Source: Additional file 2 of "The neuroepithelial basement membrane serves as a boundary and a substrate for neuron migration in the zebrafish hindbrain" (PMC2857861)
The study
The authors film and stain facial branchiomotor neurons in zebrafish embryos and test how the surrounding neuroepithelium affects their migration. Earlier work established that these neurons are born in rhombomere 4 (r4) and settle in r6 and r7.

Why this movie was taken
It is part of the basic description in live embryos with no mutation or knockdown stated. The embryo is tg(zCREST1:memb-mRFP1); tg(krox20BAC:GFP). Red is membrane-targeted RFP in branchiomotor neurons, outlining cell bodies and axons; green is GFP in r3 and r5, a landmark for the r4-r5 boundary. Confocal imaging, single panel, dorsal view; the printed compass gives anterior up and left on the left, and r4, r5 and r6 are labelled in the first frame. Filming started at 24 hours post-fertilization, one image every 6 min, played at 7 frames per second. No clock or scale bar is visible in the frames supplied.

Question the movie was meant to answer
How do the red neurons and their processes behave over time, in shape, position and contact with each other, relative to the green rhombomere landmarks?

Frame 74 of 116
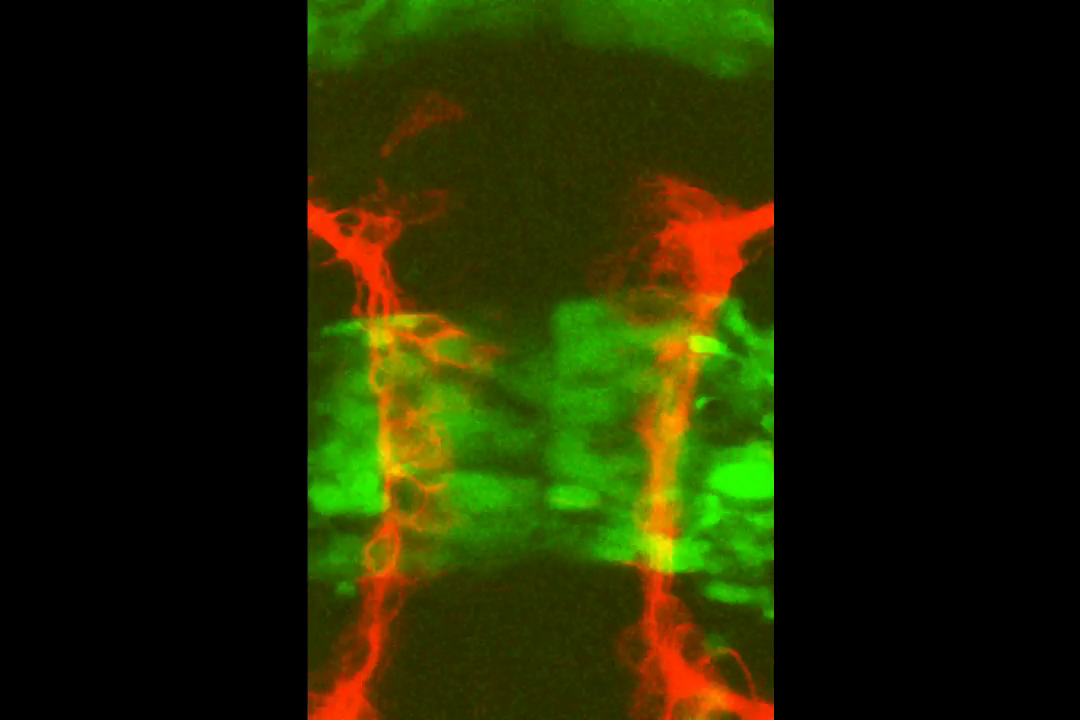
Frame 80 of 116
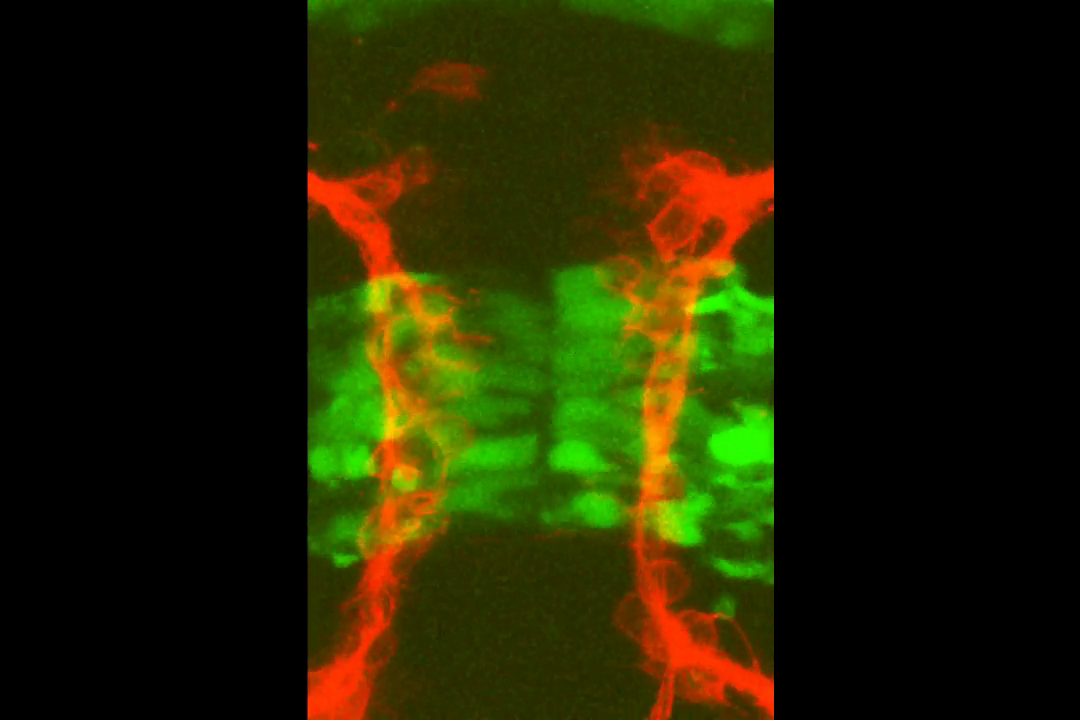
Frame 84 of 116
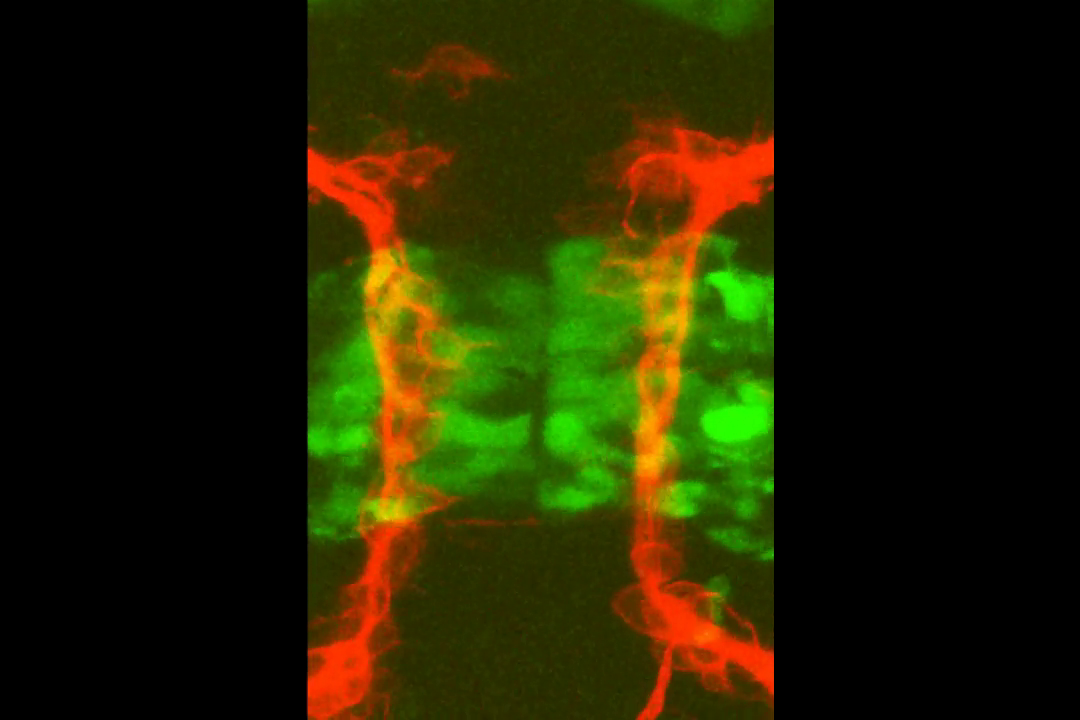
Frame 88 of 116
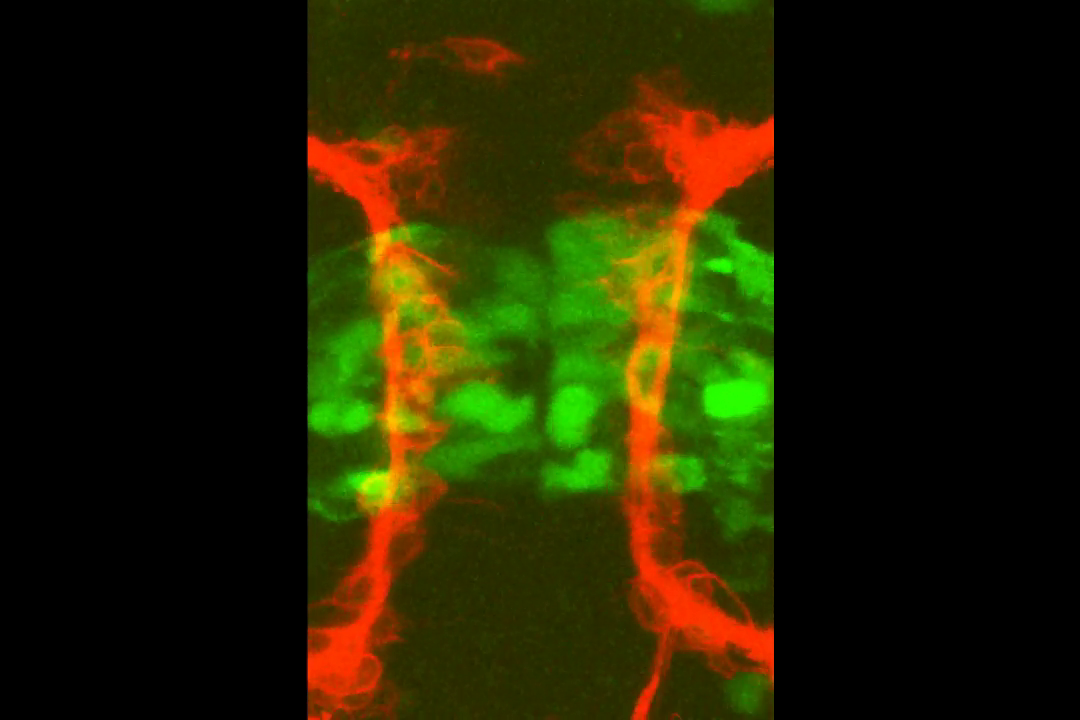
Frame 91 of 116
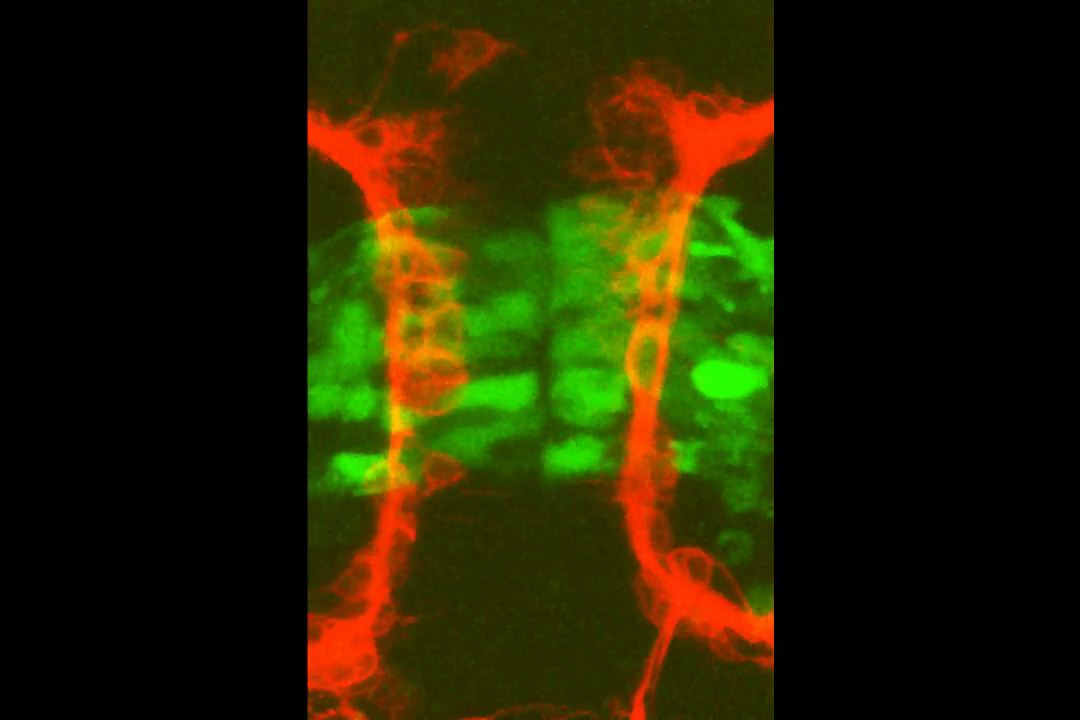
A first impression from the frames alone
An isolated r4 neuron moves toward the axon exit bundle, apparently along its own process. Seen: a lone neuron well anterior and medial to the others keeps a thin, beaded lateral process. By frames 91-93 this can be followed as a curved line from a bright bead to the left bundle. The body changes from branched to spindle-shaped, square and round, then broadens its link and joins the bundle-side group by about frames 99-103. Established: typical facial neurons move the soma away from the r4 exit and trail an axon. Inference: this cell may first translocate laterally along its process toward the axons and only later turn posteriorly, a possible recruitment step for late-born cells. Its class is unknown.

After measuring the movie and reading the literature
Lone neuron joins nerve bundle by new link
In one zebrafish embryo, one lone young hindbrain neuron first shifted toward the midline while its thin process reached a nerve bundle, then joined the bundle's cells along a new short thick bridge that lay off that process; a second lone cell showed no such detour.

Limits first: this is one cell in one embryo, in a flat projection. A 3D track and process cutting cannot be done here, and the only other isolated cell argues against a general rule.

Facial motor neurons are born in r4, send axons out there and migrate to r6-r7. The first reader saw a lone r4 cell approach the exit bundle along its own process. The approach is real; the route is doubtful.

The cell comes into view at frame 74, when the field was repositioned. Because tissue drifts about 171 px, I measured against landmarks. The soma is 62 px medial to the bundle's lateral border at 74, 106 px at 88 and 32 px at 106; about 19 px of the return is the border moving. Three registrations agree that it moves medially (46-68 px), then laterally (42-76 px) and posteriorly (15-50 px). Direction is firm, size is not. The reader missed the medial phase.

Meanwhile a knobbed process reaches out, withdraws and becomes a continuous arc to the root by 90-91. A separate link then appears. With the arc's lateral limb masked, the soma-to-root path rises from 42 at frame 90 to 62 at 96, 102 at 97 and 144 at 98; across 27 settings it is 96-102 at 97 and 84-156 at 98. The arc's outer limb stays at or below 74. The soma comes in on this bridge, medial and posterior to the bead.

Some measurements favour the first reader. Soma-bead distance falls from 85 to 61 px over frames 93-98, and part of the lateral return precedes the bridge. On the right, an isolated cell's thin process appears to thicken in place as the cell comes into contact (link 44 to 130, frames 24-44), with bundle thickening helping. So 2 of 2 isolated cells end in contact, but only 1 of 2 shows the detour, and joining is not clearly special to late cells.

Who makes the bridge, whether it pulls, the cell's class and its later entry into r5 are untested. Depth movement remains possible, since the paper reports ventral migration in r4. None of three other movies repeats it; two could not test it.

The paper states that later neurons use earlier axons but plots only posterior distance; Figures 1, 2 and 8 do not mark this event. Related work covers neuron-to-neuron adhesion. What remains new is one cell's two-contact sequence: a modest lead.

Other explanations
1. Soma translocates along or is pulled by its own process (first reader). For: the arc connects before most of the approach, soma-bead distance falls 85 to 61 px, some lateral movement precedes the bridge, and the right cell looks process-led. Against: the soma does not follow the arc's bend, and the strong link is off the arc. About 20%.
2. The cluster closes the gap. For: its edge extends toward the cell at 95-98, the bundle border shifts medially 19 px, and bundle thickening matters on the right. Against: the soma approaches in all three registrations. About 12% as main cause; likely a contribution.
3. Depth or tilt in a flat projection. For: stack repositioned at 73/74, landmarks disagree on size of movement (posterior 15-50 px), and the paper describes ventral migration in r4. Against: the link rises abruptly. About 13%.
4. Cell class: PMC5055392 reports its isl1/zCREST1 transgene also in r4 efferents. Unresolved; it does not compete with 1-3.

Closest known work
Nearest opened: PMC2857861 (source). Same: this line and movie; later-born neurons use earlier axons. Left as new: one cell's medial shift, then joining on a contact off its thin process.
PMC5055392 (opened, passages): Cdh2 neuron-to-neuron adhesion; summarises Wanner and Prince on followers needing the pioneer neuron and its axon. Differs: caudal movement at 20-24 hpf, no approach to the r4 exit.
PMC4798406 (opened, passages): r4 filopodia roughly even front to back, posterior later; lifetimes about 225 s. No soma approach.
PMC4365483 (opened, passages): branchiomotor cells reach characteristic dorsolateral and rostrocaudal positions. No such sequence.
PMC8265374 (opened, passages): zCREST1:mRFP in fzd3a mutants. No such sequence.
Wanner and Prince 2013 itself was not returned and not opened.

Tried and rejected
Uncorrected screen motion: dominated by drift. A first exit-root detector locked onto a lower bundle; repeated. Automatic soma segmentation fails at contact; right-cell segmentation merges with the bundle from about frame 30, so hand points and link strength were used. My earlier idea that the right cell was a precedent for the bridge is withdrawn: its process seems to thicken in place. The mask test varies settings around one hand-placed bead, so it is not an independent tracing. Eight searches found no paper describing the sequence.

